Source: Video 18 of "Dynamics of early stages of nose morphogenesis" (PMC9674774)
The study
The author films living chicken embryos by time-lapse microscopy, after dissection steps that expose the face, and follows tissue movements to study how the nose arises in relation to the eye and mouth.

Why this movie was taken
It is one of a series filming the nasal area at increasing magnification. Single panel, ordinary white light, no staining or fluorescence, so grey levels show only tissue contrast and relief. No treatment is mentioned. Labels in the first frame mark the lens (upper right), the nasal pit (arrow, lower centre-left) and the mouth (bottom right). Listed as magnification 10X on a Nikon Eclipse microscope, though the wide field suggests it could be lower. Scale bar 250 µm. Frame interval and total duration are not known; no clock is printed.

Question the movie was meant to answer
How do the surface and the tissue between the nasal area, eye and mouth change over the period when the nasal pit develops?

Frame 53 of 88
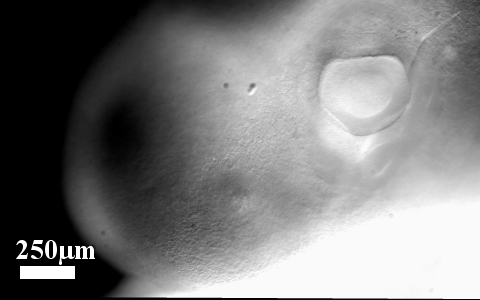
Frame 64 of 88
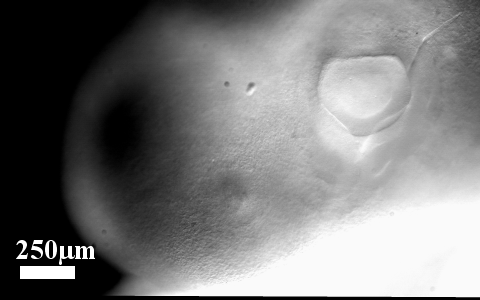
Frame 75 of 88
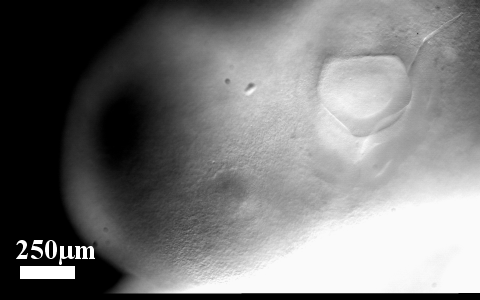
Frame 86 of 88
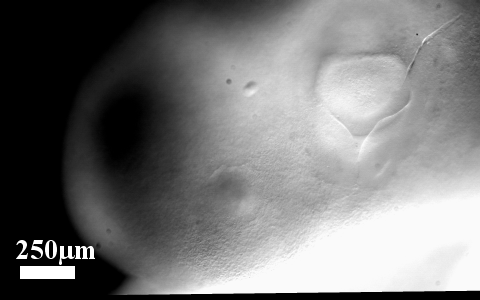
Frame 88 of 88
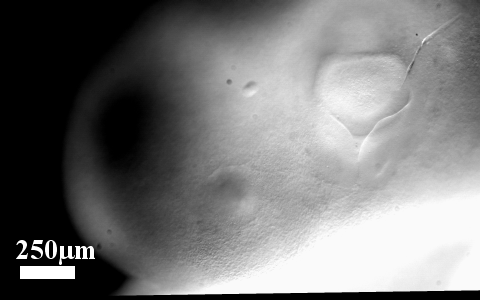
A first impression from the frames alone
One-sided nasal rim appears within a few frames and stays. Seen: at frames 64-65 the pit grades smoothly into bumpy ectoderm. By frame 68 a curved edge lies on its forebrain side, and it holds its place to frame 88. No matching arc forms toward the mouth. Neighbouring bumps are similarly sharp at frames 64-68, and the arc outlasts their blurring after frame 75, so focus alone is a weak explanation. Established: placodes invaginate by apical narrowing, with mesenchyme helping to raise the rims. Inference: a long quiet period followed by a quick one-sided edge could be a threshold (buckling-like) fold, or a hinge restricted to the forebrain-side placode boundary. The real onset speed is unknown because the frame interval is unknown, and oblique light could hide an opposite rim.

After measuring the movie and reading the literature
Nostril rim first appears on one side
In a filmed chick embryo the shallow nasal pit gains a sharp curved edge on its forebrain side only, over an estimated three-quarters of an hour; the same one-sided edge is seen in all four embryos that could be judged, and the author already describes it as the horseshoe-shaped nostril edge that appears suddenly.

The cause of this rim cannot be decided from these films: no height, force or stain data exist, and light was never reversed. What can be seen is that, as the chick nasal pit deepens, a sharp curved edge arises on its forebrain side and lasts to the end.

Line contrast rises from about 0.07 at frames 59-64 to 0.156 at frame 68 and 0.14-0.19 after, against a maximum of 0.086 among 186 nearby same-shape arcs at frame 68. The mouthward mirror does not rise. The first reader therefore saw something real.

The speed was overstated. The signal passes background by about frame 59, part of the line was visible near frames 36-46, and the fitted rise takes about nine frames. With seven hours stated for the video and six held title frames, that is roughly three-quarters of an hour. A rim already growing before frame 65 was the reader's own refuting condition, and it is partly met. Focus is not the cause: texture is flat across onset and later blurs while the arc stays.

The one-sidedness appears in 4 of 4 embryos that could be judged, including this one; a fifth was too coarse. By measurement the rim clearly beats its mirror in this movie, MOESM18 and MOESM21. In MOESM17 it beats its mirror but not every background arc, and one unaligned MOESM21 frame shows no difference. Light favours this edge in the main movie, but in MOESM17 the line is dark rather than bright and still one-sided, so I infer a real asymmetry that lighting exaggerates.

The paper already reports it: sudden appearance of the nostril edge, a horseshoe oriented to the eye-mouth corner. Figure 7c, from this movie, shows the arc, and Figure 12 models a horseshoe boundary. Figures 9 and 10 plot nose-to-eye movement, not the rim. What I add is a time course and a mirror comparison.

Buckling, a local hinge and gradual steepening that crosses visibility remain untested. One tension with the author's account is weak but measured: in all 48 overlapping patch pairs, nose-to-eye distance is shortest at frames 32-40, about 33 frames before the rim's midpoint, and shows no step at frames 60-72. This is one movie, without correction for head tilt, and not the point pair of Figure 10b. Height maps with light from two sides, at a known interval, would settle whether the rim jumps or grows.

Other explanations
1. Oblique light hides an equal mouthward rim (about 15% as main cause; probably adds contrast). For: the texture axis in the main movie (60-68 degrees) is close to the rim's normal, and the rim adjoins the dark wall in the main movie, MOESM18 and MOESM20/21. Against: mirror arcs and MOESM17, as above. The decisive test, reversing the light, cannot be run.
2. Focus shift (under 5%). For: late focus drift. Against: flat texture across onset; arc outlasts later blurring.
3. Splice or registration step (under 3%). Local shift over frames 64-70 is under 0.4 px, no duplicates except frames 1-6.
4. Threshold, buckling-like fold (about 10% as mechanism). For: fastest change within about 3 frames. Against: signal before 65, a 9-frame rise, and no step in nose-eye distance at 60-72. Height, force or cutting data are needed and absent.
5. Hinge at a forebrain-side placode boundary (untested; compatible with 4 of 4 embryos showing the same side). No film marks that boundary.

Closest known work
Nearest: PMC9674774, the source (opened). Same movie, edge, horseshoe direction and sudden onset; it adds a contraction mechanism. Left as new: only a contrast time course and a rim-against-mirror measurement.
PMC13478634 (opened in passages): zebrafish nostril orifice, skin cells remodel around the edge over a placode cavity; another species, and a hole rather than a pit rim.
PMC5825848 (opened in passages): Sox2 and BMP in mouse and chick olfactory pit formation; no filmed rim or one-sided onset in the passages read.
PMC4784948 (abstract only): placode invagination by contraction of superficial cells; related mechanism, other organs.
PMC2946559 (abstract only): ear placode invagination, not rim asymmetry.

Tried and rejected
Fixed-box sharpness does not isolate the rim. Focus, drift, splice and duplicate causes rejected for the onset. The polar quadrant test was clear in the main movie and MOESM18 but weak in MOESM17 (upper-left 0.049 against lower-left 0.047 at frame 24). The idea that the rim assembles from separate pieces was dropped as a claim: seen by eye in MOESM17 and MOESM18 only, never measured. Light gave an axis, not a sign. Seven literature searches found no separate report of one-sided chick nasal rim onset; open titles and abstracts only.

